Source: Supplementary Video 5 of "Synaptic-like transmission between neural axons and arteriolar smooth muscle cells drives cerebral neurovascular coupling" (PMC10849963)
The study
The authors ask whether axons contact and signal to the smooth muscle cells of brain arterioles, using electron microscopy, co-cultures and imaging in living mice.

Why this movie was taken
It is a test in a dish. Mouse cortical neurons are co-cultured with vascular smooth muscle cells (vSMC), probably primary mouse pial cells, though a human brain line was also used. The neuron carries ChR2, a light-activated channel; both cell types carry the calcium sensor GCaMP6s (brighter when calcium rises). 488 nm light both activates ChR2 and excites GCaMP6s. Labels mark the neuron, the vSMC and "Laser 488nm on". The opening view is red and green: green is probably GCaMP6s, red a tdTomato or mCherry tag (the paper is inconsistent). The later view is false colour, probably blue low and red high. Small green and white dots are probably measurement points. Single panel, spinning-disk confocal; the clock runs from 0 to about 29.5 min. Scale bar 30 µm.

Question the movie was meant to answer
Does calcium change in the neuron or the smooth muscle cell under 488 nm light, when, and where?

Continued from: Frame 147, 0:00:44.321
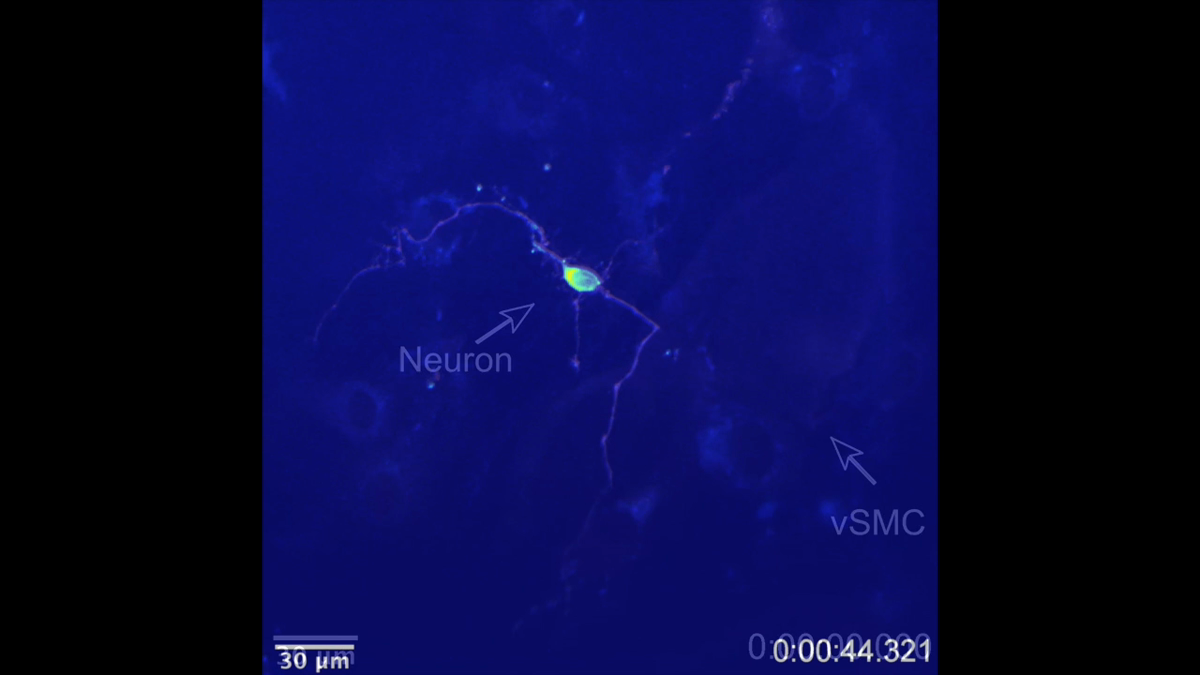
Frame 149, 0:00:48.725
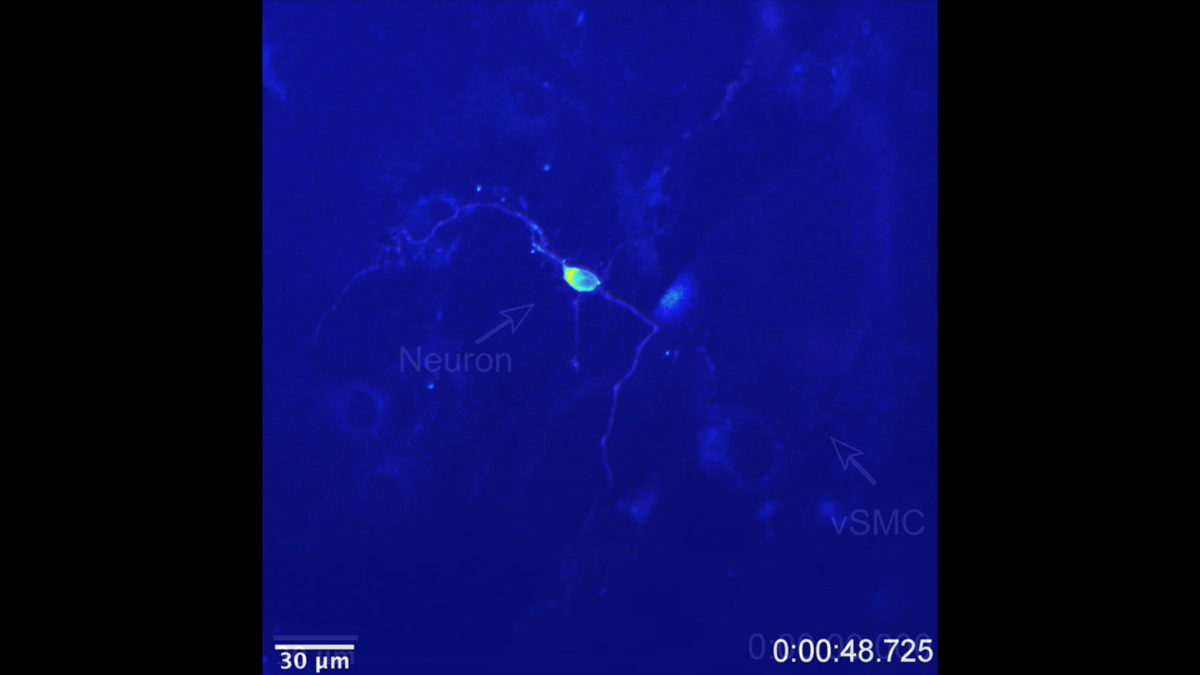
The first local event of the recording appears in the labelled muscle cell, just inside the margin that the neurite's bend touches: within 4.4 s, a compact patch roughly 16 by 9 µm brightens where nothing stood out before. Its centre is about 13 µm from the bend, and its long axis lies along the margin of the tagged sheet. If this is GCaMP6s, calcium has probably risen in one region of the muscle cell, through release from internal stores or entry across the membrane, without yet spreading through the rest of it. A loose cell drifting into the focal plane could look similar in a single view.

The site is next to the possible contact proposed earlier, but the soma shows no clear rise beforehand and no "Laser 488nm on" label has appeared. Neuronal transmission is therefore unproven; spontaneous muscle activity or ChR2 activation by the imaging light remain possible. Fading in place or spreading through the sheet would favour calcium, whereas sideways movement would favour drift.

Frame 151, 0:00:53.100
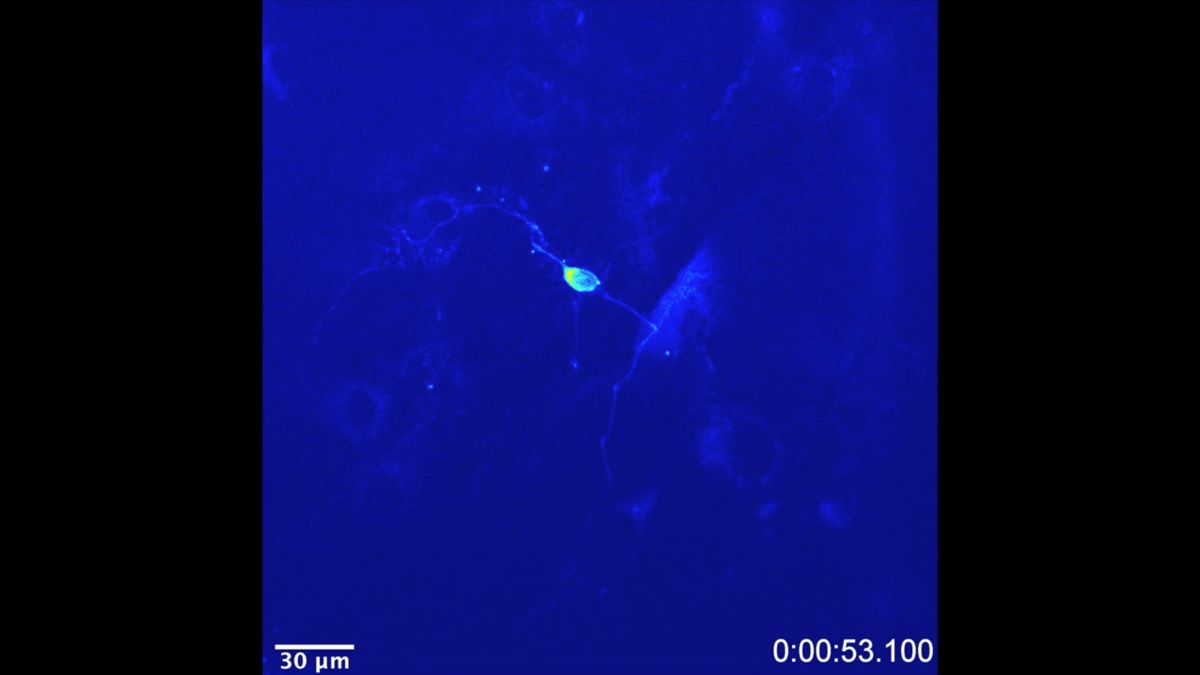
The calcium signal in the labelled muscle cell is spreading: in 4.4 s the compact patch has become a band about 45-50 µm long, fainter at its original centre, with one end reaching past the neurite's bend. The band follows the near margin of the tagged sheet, which favours a calcium wave inside that cell over a loose cell drifting by. The ends advanced about 15 µm each, averaging at least 3 µm/s, within the 2-30 µm/s cited for smooth muscle calcium waves (PMC3567057). In cultured vascular muscle, such waves travel as IP3 receptors on neighbouring stores release calcium in turn (PMC3567057), while pumps clear calcium behind.

Most of the cell, including the far side where the arrow points, does not take part, so the wave stays regional. The neurite looks brighter where it overlaps the band, perhaps only from added muscle signal. The soma shows no clear rise and no laser label appears, so spontaneous activity remains plausible.

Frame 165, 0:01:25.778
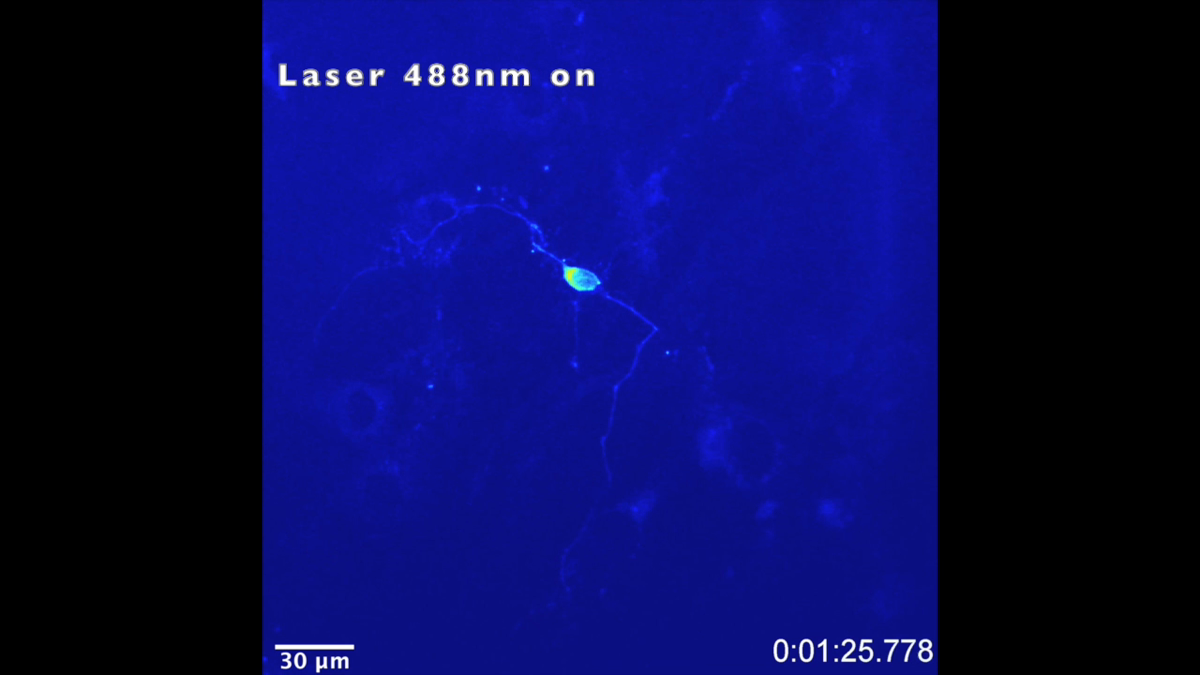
The muscle cell's calcium wave has ended: the whole band is gone within 4.3 s of the last view. From first sighting to disappearance it lasted between about 4 and 13 s, and leaves no displaced cell behind, which strengthens the calcium reading over drift. In other smooth muscle, such a rise ends as pumps return calcium to the stores or export it. The neurite at the bend also loses its extra brightness, so that was probably overlying muscle signal.

The "Laser 488nm on" label fades in only as the wave disappears, yet neither the background nor the soma steps up with it, and GCaMP6s was already visible. The light was therefore probably on beforehand, and the label cannot be used to call the wave unstimulated. For the next 28 s neither the muscle cell nor the soma shows a clear rise, although ChR2-EGFP may mask a small somatic response. A distal, curved stretch of neurite becomes visible by 1:21, perhaps from local calcium entry or a slight focus shift, and the stretch between soma and bend begins to brighten slightly.

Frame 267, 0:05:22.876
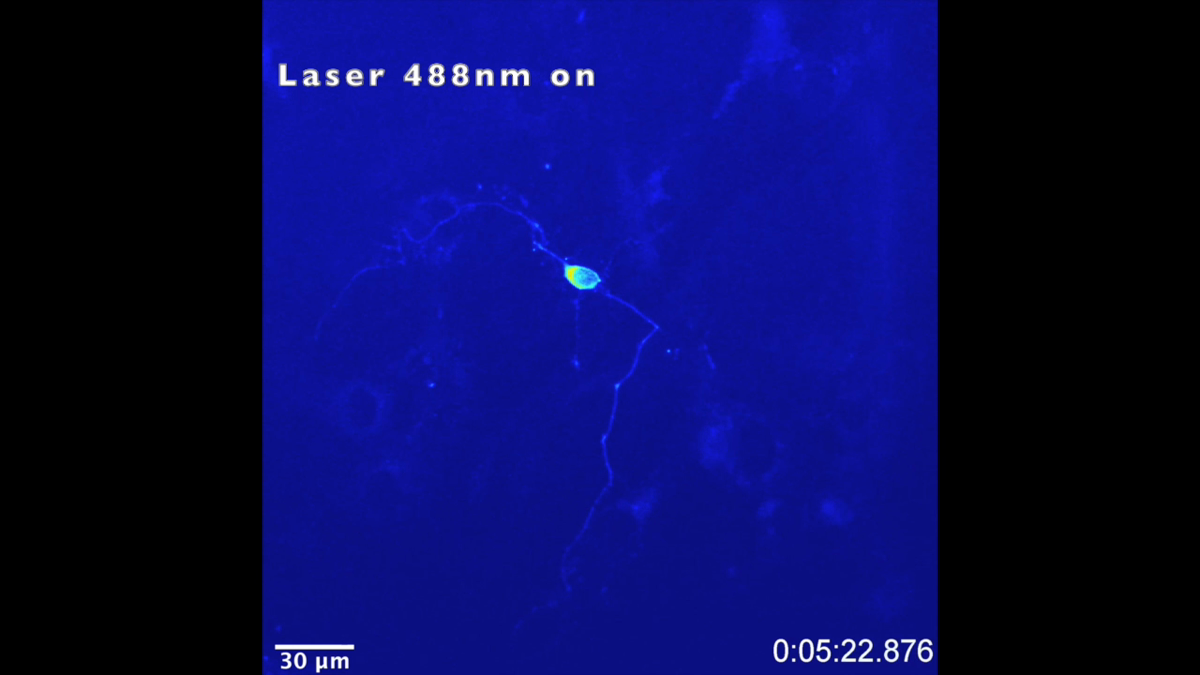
The neuron shows one small local calcium event in this interval: the stretch of neurite between soma and bend brightens at about 1:30 and largely falls back within some 15 s, while the soma stays flat. A rise confined to one stretch suggests local entry through ChR2 or voltage-gated channels there, not a spike invading the whole cell, though sampling every few seconds would blur spikes. From about 4:00 the soma begins a very slow climb, gaining less than a tenth of its signal by the end. In other neurons ChR2 partly desensitises under continuous light, so weak sustained entry could produce this, with ChR2-EGFP masking part of it.

The labelled muscle cell shows no strong patch in these four minutes and no second wave near the bend, so its resting rate of large events is low. The neurite beyond the bend becomes continuous with its distal curve by 2:03 and stays so, while puncta elsewhere dim slightly, which fits a small focus change. From about 5:00, a distant cell more than 100 µm from the soma brightens along a streak; this could be spontaneous calcium activity or focus.

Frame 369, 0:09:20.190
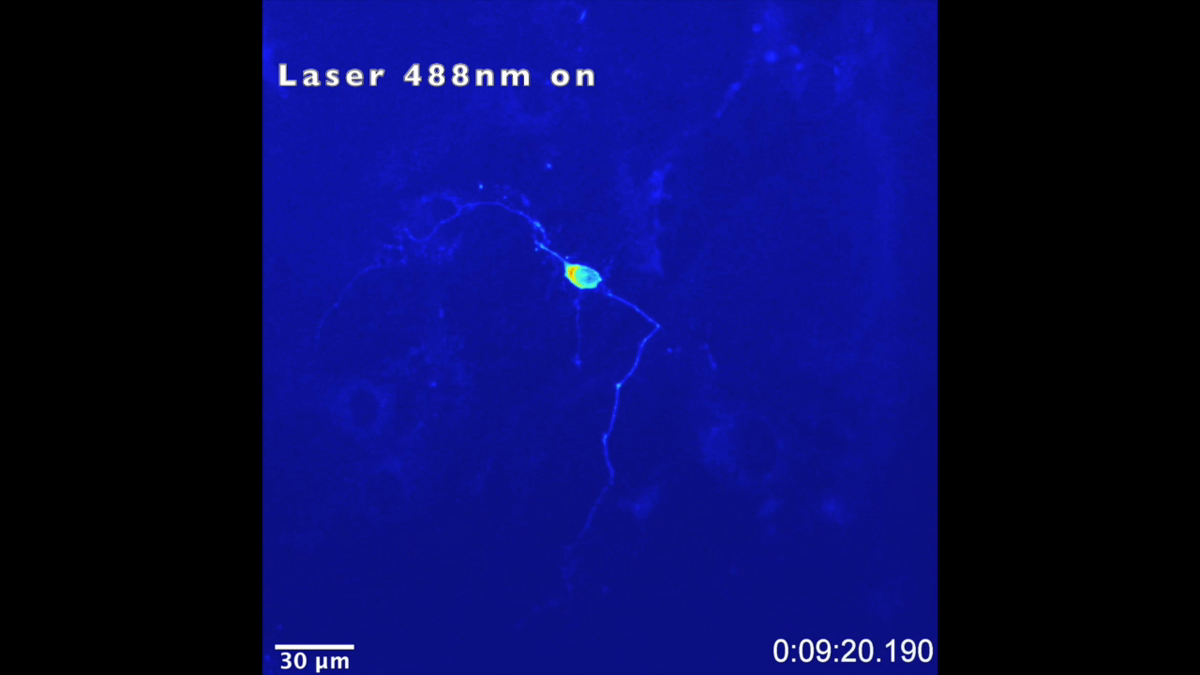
The neuron takes its first clear step to a higher calcium level. Its soma rises by about a tenth between 7:38 and 7:51 and stays up. The neurite to the bend climbs with it, peaks at 8:13, then falls back within about 20 s while the soma holds. An earlier, smaller rise in the same stretch peaks at 5:40. The neurite keeps the same apparent width as it brightens and the dim neighbours fade, so calcium entry through ChR2 and voltage-gated channels explains this better than refocusing. The thin neurite probably clears calcium sooner than the soma because of its large surface for its volume.

The muscle side fires brief local events. At 5:36 a strong patch about 25 µm across flashes just beyond the labelled cell's far margin, about 90 µm from the bend, and is gone within 4.4 s; a fainter one appears at 8:00, about 84 µm from the bend inside the labelled cell. Both fall during rises of the bend neurite, as transmission would predict, but two coincidences over such distances cannot establish it.

The distant cell's streak persists and resolves into bead-like swellings, which favours refocusing or varicose remodelling over a brief calcium event.

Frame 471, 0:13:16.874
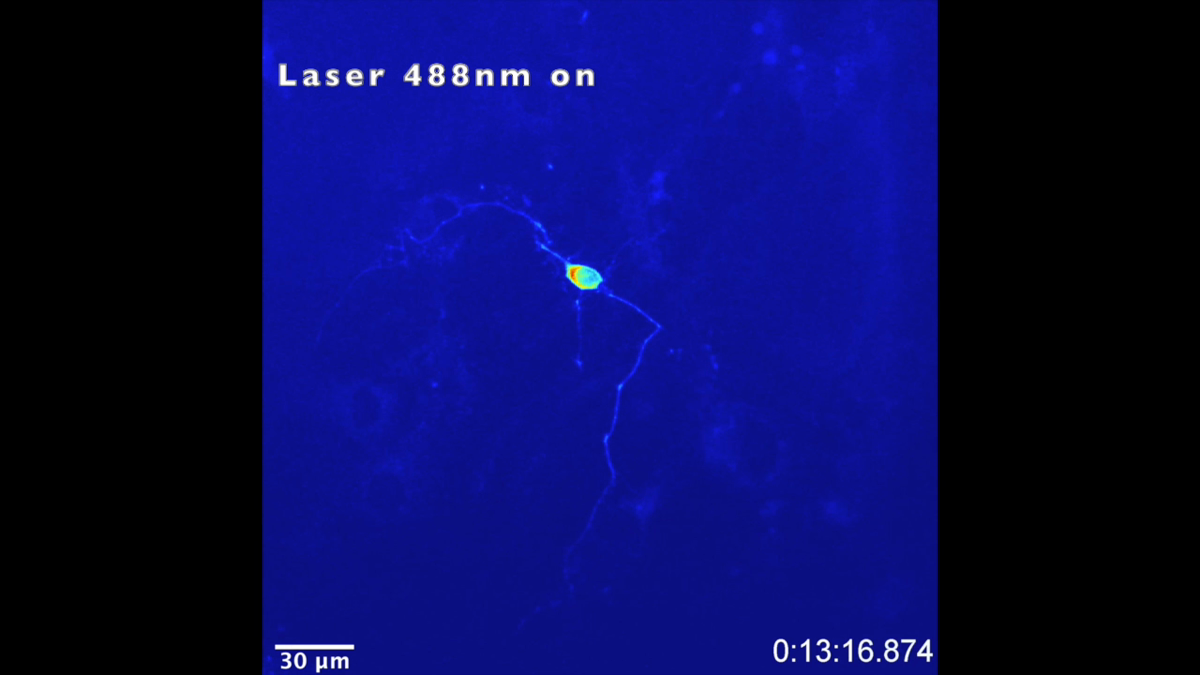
The neuron fires local calcium transients in separate neurites. At 10:06 the stretch between soma and bend brightens abruptly, its strongest flash so far, and is mostly down by 10:10. At 10:51-10:58 the first stretch of the opposite process brightens instead. The soma scarcely follows either, so calcium entry is probably compartmental, with each neurite crossing its own threshold under steady ChR2 drive. The soma then steps up by about a tenth from 12:29 to 13:17.

A flat cell about 120 µm from the soma, near the upper end of the labelled muscle cell, flashes across most of its body. The rise is abrupt, between 10:34 and 10:38; it falls by about half within 15 s and leaves a dim tail of some three minutes. A fast rise with a slow tail fits store release prolonged by membrane entry. The cell carries the dTomato tag, so its change supports GCaMP6s rather than autofluorescence. No process of this neuron visibly reaches it, so transmission is unproven.

Smaller patches appear at 9:29 and 11:07 beyond the labelled cell's far margin and, faintly, at 11:43 inside it, so muscle-side activity stays local and brief.

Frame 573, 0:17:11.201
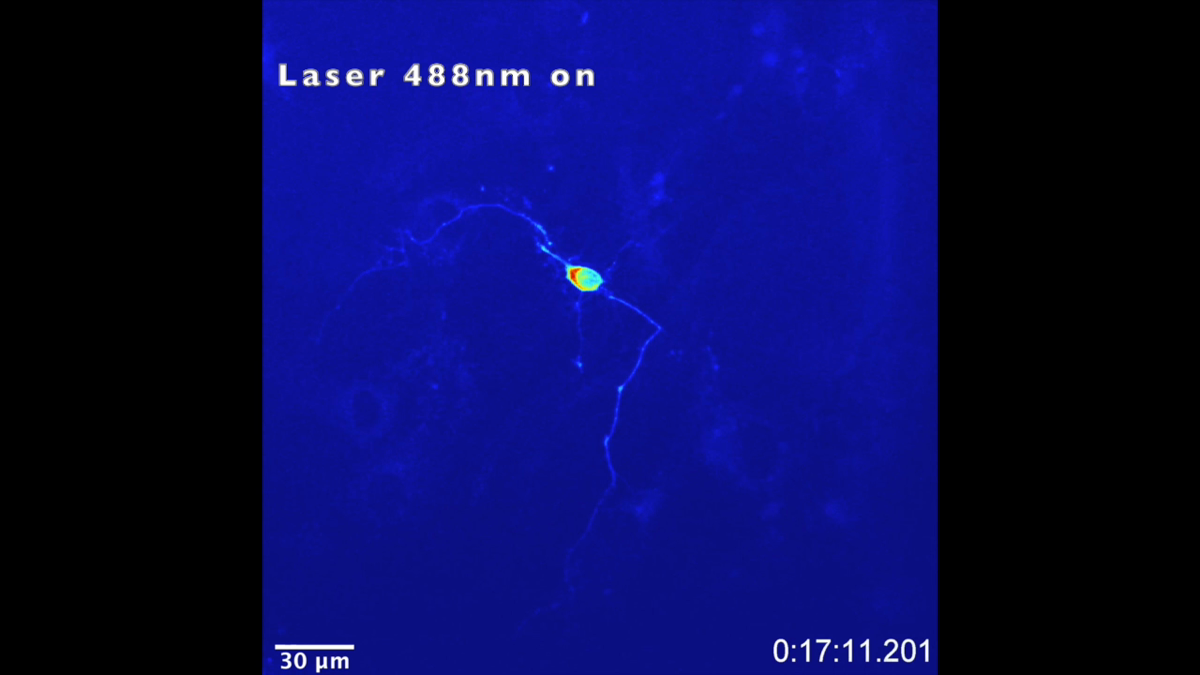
The neuron produces a true somatic calcium transient on top of its raised level. The whole soma brightens from 13:50, peaks at 13:58 and falls over the next 20 s, with the opposite process brightening too; this rise and decay in place fits a burst of firing driven by ChR2, blurred by slow sampling. A second step follows at 16:26-16:39, when the first stretch of the opposite process and the soma rise together and the soma then stays higher. The neurites remain continuous without obvious swelling, so there is no visible sign of calcium-overload damage.

The labelled muscle cell has brief regional events. A patch about 33 µm from the bend appears at 14:11-14:18, some 13 s after the somatic peak. Another, about 64 µm from the bend, brightens at 15:12-15:20 and lingers faintly until about 16:00; the same site fires again at 16:26, as the neuron's second step begins. A site that repeats is probably a cluster of stores that releases easily. Two of these three main events follow or accompany a neuronal rise and one does not, so coupling is possible but not shown.

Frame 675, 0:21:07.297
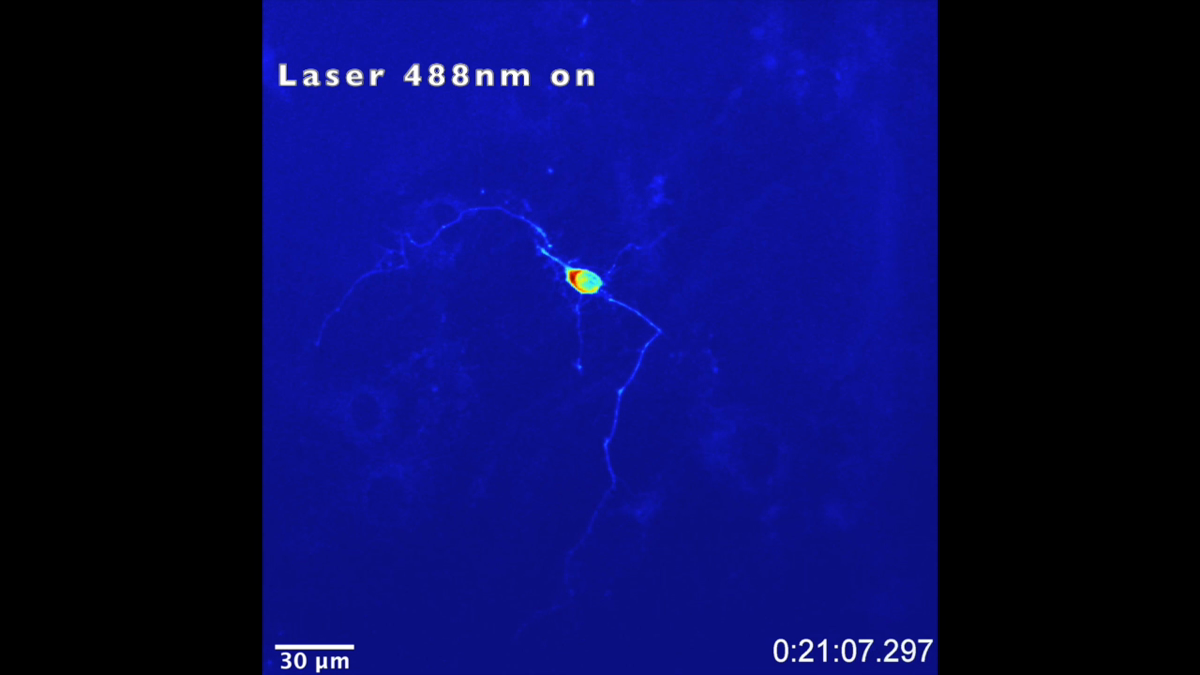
The neuron's calcium rises in the neurite first and in the soma with it, and two muscle events follow. From about 19:17 the neurite through and beyond the bend brightens, peaking at 19:36 beyond the bend and about 19:45 before it; the soma steps up by nearly a tenth between 19:27 and 20:26 and stays high, while the thin neurite eases sooner. At 19:49 a faint patch appears about 42 µm from the bend, near the neurite's course. At 19:58 a compact, intense spot flashes in the bright central region of the labelled muscle cell, some 62 µm from the bend. Each is gone within 6.5 s, as expected of local store release.

This is the clearest neuron-then-muscle sequence so far, with a lag of roughly 10-20 s from the neurite's peak beyond the bend. Such a lag is long for direct synaptic transmission but could suit a slower messenger cascade, and a single sequence does not show causation. A strong spot at 17:20 near the labelled cell's lower margin has no comparable neuronal rise before it, so muscle can also fire without one.

From 20:26 the opposite process's distal end and a fine process near the soma sharpen while the bend neurite eases, which suggests some refocusing.

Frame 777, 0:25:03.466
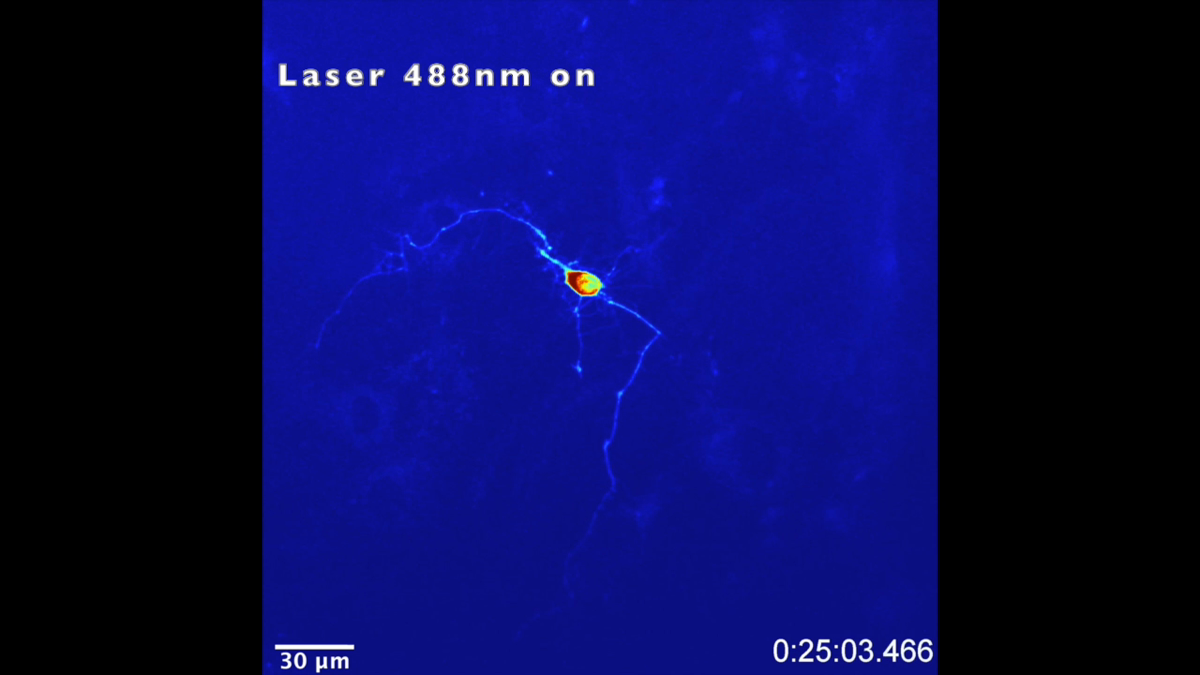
The labelled muscle cell becomes clearly more active, and its margin beside the neurite's bend fires repeatedly. Patches appear there, about 15 µm from the bend, at 21:22 and faintly at 22:04; at 22:14 and again at 22:27 larger patches span the margin, the later one along nearly the same line as the first wave, and all are gone by 22:32. A second site about 25 µm from the bend fires at 22:08 and 22:50-23:09. Events also occur farther out, at 23:41 beyond the arrowed margin and at 24:42-25:03 on the far edge, about 90 µm from the bend, where calcium pulses on and off for over 20 s. Recurrence at fixed places suggests clusters of stores that release readily.

The neuron's soma starts a new climb at 22:04 after half a minute of level signal, gains about a tenth by 22:41 and keeps rising. The climb begins as the burst of muscle events near the bend begins, so neuronal drive could have contributed, though the 21:22 patch came earlier and the sampling cannot order the 22:04 changes. Sharper fine processes suggest that refocusing adds to the rise. About eight clear muscle events in four minutes, against three or four in each earlier interval of this length, indicate a rising rate.

